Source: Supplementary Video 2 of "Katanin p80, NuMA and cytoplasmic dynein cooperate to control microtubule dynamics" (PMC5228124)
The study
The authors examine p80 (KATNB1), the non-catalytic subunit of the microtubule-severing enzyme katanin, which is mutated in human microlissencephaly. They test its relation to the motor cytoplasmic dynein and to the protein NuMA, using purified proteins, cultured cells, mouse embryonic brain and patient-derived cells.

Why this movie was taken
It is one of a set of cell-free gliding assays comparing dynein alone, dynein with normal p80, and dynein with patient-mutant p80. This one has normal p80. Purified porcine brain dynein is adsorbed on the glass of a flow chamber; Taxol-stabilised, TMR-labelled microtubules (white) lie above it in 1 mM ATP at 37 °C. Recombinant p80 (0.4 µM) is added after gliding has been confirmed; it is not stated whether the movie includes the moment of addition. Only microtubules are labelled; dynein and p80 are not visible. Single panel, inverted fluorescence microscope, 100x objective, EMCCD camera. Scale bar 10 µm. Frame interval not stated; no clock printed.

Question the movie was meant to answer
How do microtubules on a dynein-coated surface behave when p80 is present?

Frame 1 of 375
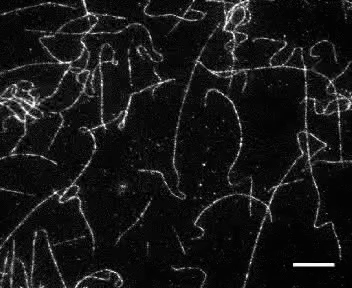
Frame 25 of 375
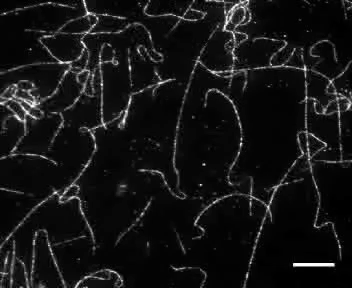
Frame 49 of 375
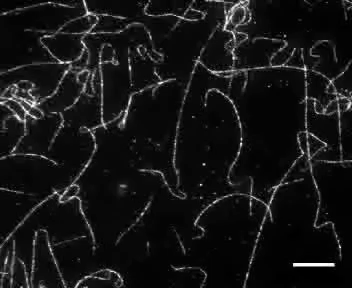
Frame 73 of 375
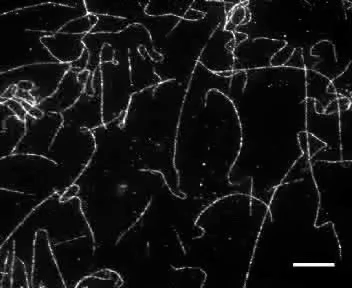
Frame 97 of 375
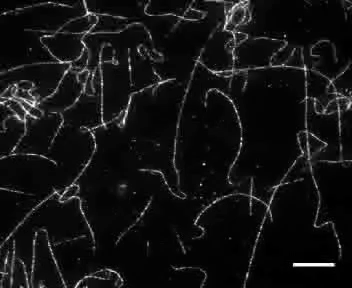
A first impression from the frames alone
Uniform arrest without release: microtubules on dynein neither glide nor leave the surface in ATP with p80 reported present. Seen: long, short, straight and bent filaments keep their paths from first frame to last, and label marks on representative filaments stay within about 0.1 µm along the lattice by my notes. Established: dynein on glass with 1 mM ATP normally glides filaments, and a motor that merely lost grip would let short ones diffuse away. Inference: the chamber holds filaments in a bound, non-transporting state, either dynein locked on its track or p80 tethering the track. The companion movies (gliding with dynein alone and with G33W, arrest with S535L) point to p80, if buffers match. The arrest itself was probably the intended result; the unresolved part is how so strong a hold arises on even the shortest filaments, and why it is already complete at frame 1.

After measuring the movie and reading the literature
P80 freezes dynein-driven filaments without releasing them
In this movie, with the katanin subunit p80 reported present, all 18 isolated short filaments tested and all five filaments traced along their length stay fixed on the dynein-coated surface, which is the arrest the source paper already reports.

The first reader's observation holds; why it happens cannot be tested in this movie, because only microtubules are visible, p80 is already present at frame 1 and there is no p80-on-bare-glass or ATPase control.

What is seen: with p80, 18 of 18 isolated short objects stay put, 228 tiles move a median of 0.011 µm once a rigid drift of about 0.23 µm is removed, and speckles along five traced filaments slide by at most 0.053 µm, where an imposed 0.128 µm slide is recovered. Frames are not repeated and the codec redraws every 24 frames. The same tests register wholesale movement in the dynein-alone and G33W movies.

This is the published result. The text, Fig. 1d (this very field), Fig. 1e and the legend state it. Arrest at frame 1 is expected, since p80 was added after gliding was confirmed.

The paper's mutants narrow the reader's choice between locked dynein and p80 glue. Δ1-56 and G33W bundle microtubules but do not bind dynein, and gliding continues. S535L and L540R bind dynein but do not bundle, and gliding stops. Dynein binding is therefore what tracks with arrest. Arrest without release has a direct precedent: LIS1 stops gliding while microtubules remain on dynein-coated glass. The molecular state remains inference.

Measurements against parts of the reading: static short filaments are not specific to arrest, since 12 of 41 are also static with Δ1-56, where dynein works, some beside moving ones. Nor is total stillness general: by the strict test only 13 of 23 short objects in S535L and 7 of 20 in L540R are static.

That graded stillness is the only part not in the paper. End patches changed in 1 of 180 cases with wild type, 24 of 123 with S535L and 34 of 74 with L540R. Degrading the wild-type movie to mutant signal-to-noise left at most 1 of about 189 changing, so dimness alone does not explain it; but threefold worse noise would match S535L, the contrast-matched S535L count falls to 8 of 98, and in L540R midpoints change as much as ends. Focus, dynein density and session differ, with one movie each. I give a C-terminal pinning role about 20%.

Overall: real, already reported, and of a kind known for LIS1.

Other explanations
1. p80 glues filaments to the glass without dynein: about 10% as sole cause. For: p80 bundles microtubules (Fig. 6b); 12/41 short objects are static with Δ1-56, which keeps bundling. Against: long filaments glide in Δ1-56 and G33W; G33W has 0/44 static; bundling-deficient mutants arrest.
2. Dynein hold plus p80 C-terminal microtubule contact: about 25% as a contributor to how complete the wild-type hold is (not exclusive of the best explanation). For: end patches changing 1/180 wild type, 24/123 S535L, 34/74 L540R; after degrading the wild-type movie to mutant signal-to-noise, still only 0-1 of about 160-190. Against: in L540R contrast-matched midpoints change as much as ends (35 v 28 of 68), so it is not end-specific; in S535L the matched count falls to 8/98; degrading two to three times further (three for S535L rates, 24/202) reproduces such losses; mutant movies are sparser, partly out of focus and may have less surface dynein.
3. Buffer, ATP depletion or dead dynein: about 12%. For: one movie per condition; buffer control worded unclearly in Methods. Against: mutant proteins added the same way leave gliding intact; Fig. 1e uses 50 filaments from 5 movies.
4. Still, copied or drift-masked video: below 2%; sub-pixel drift, no duplicates, keyframe refresh.

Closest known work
PMC5228124 (source, opened): same experiment, same arrest; nothing new is left in the main claim.
PMC5413349 (opened by passages): nearest other paper. LIS1 stops gliding on surface-immobilised human dynein while microtubules still associate with the glass and dynein stays on it; LIS1-only glass does not hold microtubules. Same: arrest without release. Different: LIS1, with the surface controls missing here.
PMC3438448 (opened by passages): yeast LIS1 slows gliding and prolongs attachment; its abstract says attachment lasts even during ATPase cycles. Slowing, not full arrest.
PMC4359366 (abstract only): LIS1 sterically blocks the dynein linker. No other p80-dynein gliding study appeared in searches.
Left as new: only the graded stillness between wild type and C-terminal mutants, unproven.

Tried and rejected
Frozen or duplicated video: rejected. Creep hidden by drift: limited to a few hundredths of a µm in most tiles. Short filaments as the most telling evidence: weakened, 12/41 also static in the gliding Δ1-56 movie. Ends selectively loose in both mutants: supported weakly in S535L (8/98 v 0 matched), rejected in L540R. Dimness as full cause of the mutant difference: not supported at matched signal-to-noise, possible if effective signal is about three times worse. Onset of arrest within the movie: none seen. Frame interval: not stated; one tip judged by eye in Video 1 moved about 10 px in 16 frames, which at 1 µm/s gives about 0.15 s per frame, about 55 s in all, consistent with Fig. 1d's 50 s; an estimate only.

